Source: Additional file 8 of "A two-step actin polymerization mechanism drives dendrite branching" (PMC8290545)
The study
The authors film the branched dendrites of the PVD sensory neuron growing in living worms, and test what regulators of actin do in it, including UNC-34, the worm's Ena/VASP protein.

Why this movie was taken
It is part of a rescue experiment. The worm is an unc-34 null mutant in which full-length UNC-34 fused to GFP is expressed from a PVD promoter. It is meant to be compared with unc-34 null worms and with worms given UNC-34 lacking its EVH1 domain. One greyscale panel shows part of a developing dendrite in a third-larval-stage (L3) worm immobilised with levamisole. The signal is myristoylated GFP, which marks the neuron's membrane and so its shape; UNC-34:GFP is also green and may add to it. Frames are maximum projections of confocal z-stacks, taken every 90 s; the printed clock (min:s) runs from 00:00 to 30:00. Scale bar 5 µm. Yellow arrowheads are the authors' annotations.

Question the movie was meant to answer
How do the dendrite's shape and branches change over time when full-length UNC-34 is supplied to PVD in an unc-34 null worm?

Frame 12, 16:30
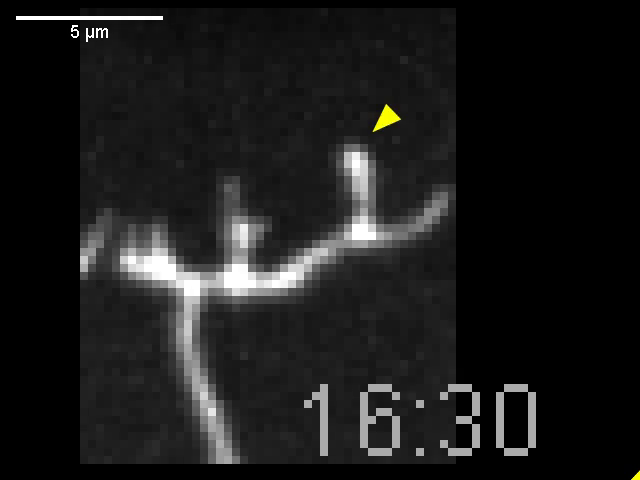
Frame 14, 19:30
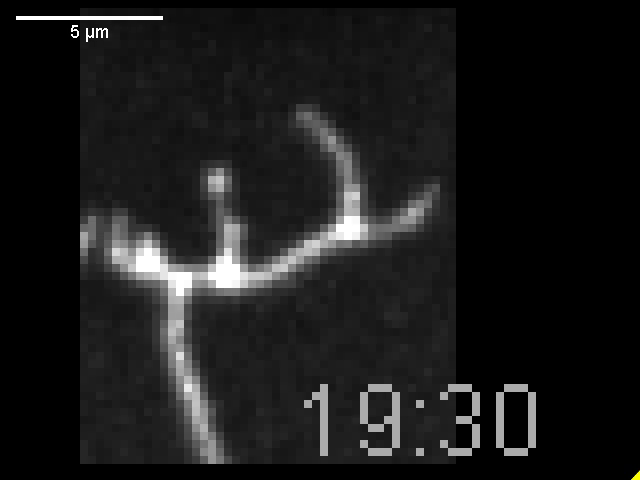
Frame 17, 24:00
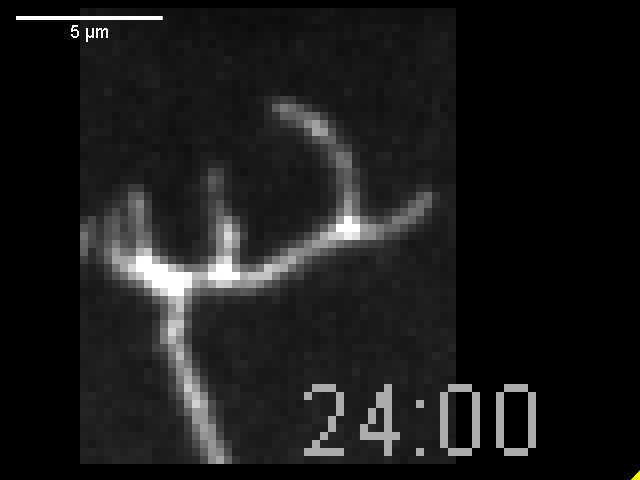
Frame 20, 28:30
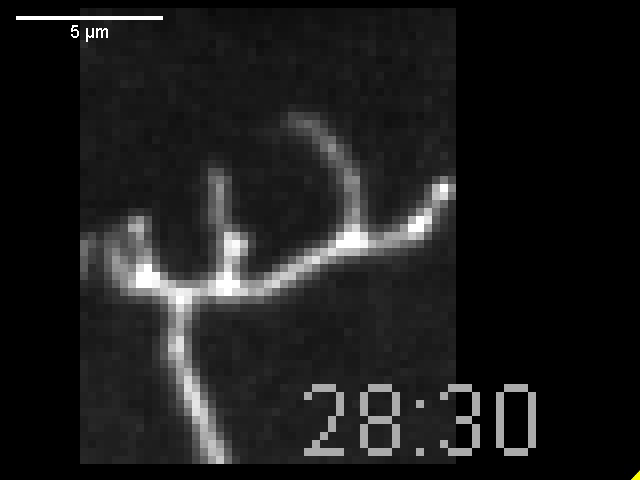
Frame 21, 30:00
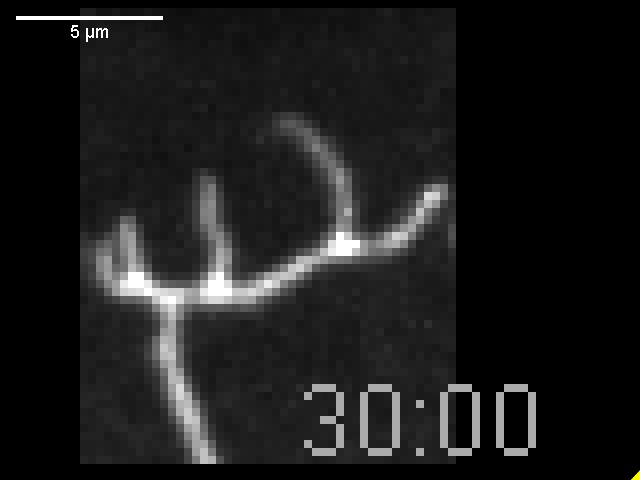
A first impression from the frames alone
The brightest, thickest zone seems to move from place to place, like a migrating wave of material. Seen: thick signal lies on the longer arm near the far outgrowth at 12:00-13:30, gathers nearer the middle branch at 15:00-16:30, fills that branch's stalk at 18:00, and a bulb sits on its straight prong at 19:30. A second sequence runs from the shorter arm's branch (21:00) to its base (22:30), the arm up to the T (24:00), the middle stalk (25:30) and the brightened far end (27:00-28:30). Neighbouring positions often light up in turn as the previous one dims. Inference: a moving domain of membrane or actin regulators may visit branch sites and prime them, which would explain why growth shifts from branch to branch. Established: travelling actin-rich waves are known in neurites of other neurons. Against it, two sites are sometimes bright together (15:00), and the jump to the far end is not traced along the arm.

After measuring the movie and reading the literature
Dendrite swellings light up in turn
In one growing worm dendrite, thick bright spots appear at one place after another, but the measurements fit spots that pulse in place better than a single patch travelling along it.

First, what is missing. Nothing in this movie can show that the same material reaches the next site; photoconversion or 5-10 s unsaturated imaging would be needed. The measurable tests mostly came out against travel.

What is seen, in one dendrite: thick bright zones change place. The long arm carries a lump at one spot in frames 3-6, none in frame 7, and one again at the same spot in frame 8. It spreads towards the far branch in frames 9-10. Frame 11 has two lumps, frame 12 one near the middle branch, and in frame 13 the arm is flat while the middle stalk fills. Later the left branch, its base, the middle stalk and the far end brighten in that order. Total signal is roughly steady at 32-42 units, so these changes are local.

Five of six called steps pair a loss with a gain next along the route, but they were picked after the fact, one skips the arm, and none has an intermediate position. The near lump of frame 11 was already faint in frame 9, so it may have grown in place.

The arm's frame-to-frame correlation peaks at zero displacement. With the same sampling, simulated lumps moving at 0.6 µm/min or more give a displaced peak in at least 398 of 400 runs. That argues against regular travel on this arm, though one isolated movement could hide among pulses, and slower movement (0.3 µm/min, 232 of 400) would often be missed. The order of hottest sites is path-like in 3 of 10 analysis settings and not in 7, so it is fragile evidence for travel.

Of three other movies measured, none shows a clear travelling zone: wild type, an unc-34 null shaft, where a fixed bright end limits the test, and a 15 s film where membrane signal mostly fades in place, with one or two slow slanted tracks.

The pulses themselves are the paper's swellings: local widenings that precede filopodia, modelled as forming in place. Figure 6C shows apparently this dendrite, with a swelling marked. The Discussion already likens swellings to fly actin blobs, which do move and stall at branch sites.

I conclude that swellings pulsing at preferred sites explain this movie best (about 0.75). A moving domain keeps about 0.2. Priming of branch sites, and any cause of the order, are untested. This says nothing about PVD dendrites in general beyond the few movies counted.

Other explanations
1. Moving domain, actin-blob-like; about 0.2. For: apparent shift in frames 10-12 of about 1.7 µm in 3 min, then the stalk fills in frame 13; 5 of 6 steps pair loss with gain; some path-like order. Against: zero-displacement correlation with good simulated power, two lumps at once, skipped segments, 0 of 3 other movies. The 16-17 pair straddles a region border. Needed tests that cannot be run: 5-10 s unsaturated imaging, and photoconversion to show transfer of the same material.
2. Chance order of independent pulses; included in the best explanation. Lag-1 neighbour correlation 0.124, p = 0.029 by time shift, 0.11 by site shuffle; frames 7-21 p = 0.028 and 0.056; frames 11-20 p = 0.098 and 0.035. Neighbour-hop rate not enriched (p = 0.14, 0.34, 0.77). The hop test had low power for weak waves (0.08 at 1 SD, 0.48 at 2 SD).
3. Artefact of drift, clipping, projection or focus; about 0.05. Local width changes occur beside steady neighbours.
4. UNC-34:GFP adding to membrane signal: not separable here, and a contribution remains possible; not required, because swellings occur in wild type and unc-34 null without it.

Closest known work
PMC6168249 (passages opened), nearest: actin blobs in Drosophila class IV dendrites move both ways at 1.4 ± 0.6 µm/min, turn at branch points, split, and stall where branches form. Same: proposed moving domain that primes branch sites. Different: fly, F-actin label, real tracks. Left as new: only whether PVD swellings move likewise, which is not shown here.
PMC8290545 (source, opened): PVD swellings before branching, already likened to actin blobs; travel not described in what I read.
PMC4805541 (passages opened): actin waves widen cultured hippocampal neurites, moving soma to tip. Different cell and direction.
PMC5372798, PMC12516318 (not opened; abstracts listed): hippocampal actin waves; local Spire-dependent actin burst at new branch sites in fly.

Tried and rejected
First file 6 kymograph followed the wrong ridge and annotation arrows, redone in a check. First file 2 kymograph was swamped by asterisks, redone on the clean shaft in a check. Hottest-site order gave mean hop 2.00 against 2.88 (p = 0.006) for frames 1-21, p = 0.04 for 7-21 and p = 0.54 for 11-20; because stays lower that mean, I repeated it without stays under several detrendings, and it holds in only 3 of 10, uncorrected. Left branch against left base anticorrelation (-0.75) is not taken as transfer because the regions share a hand-set border.

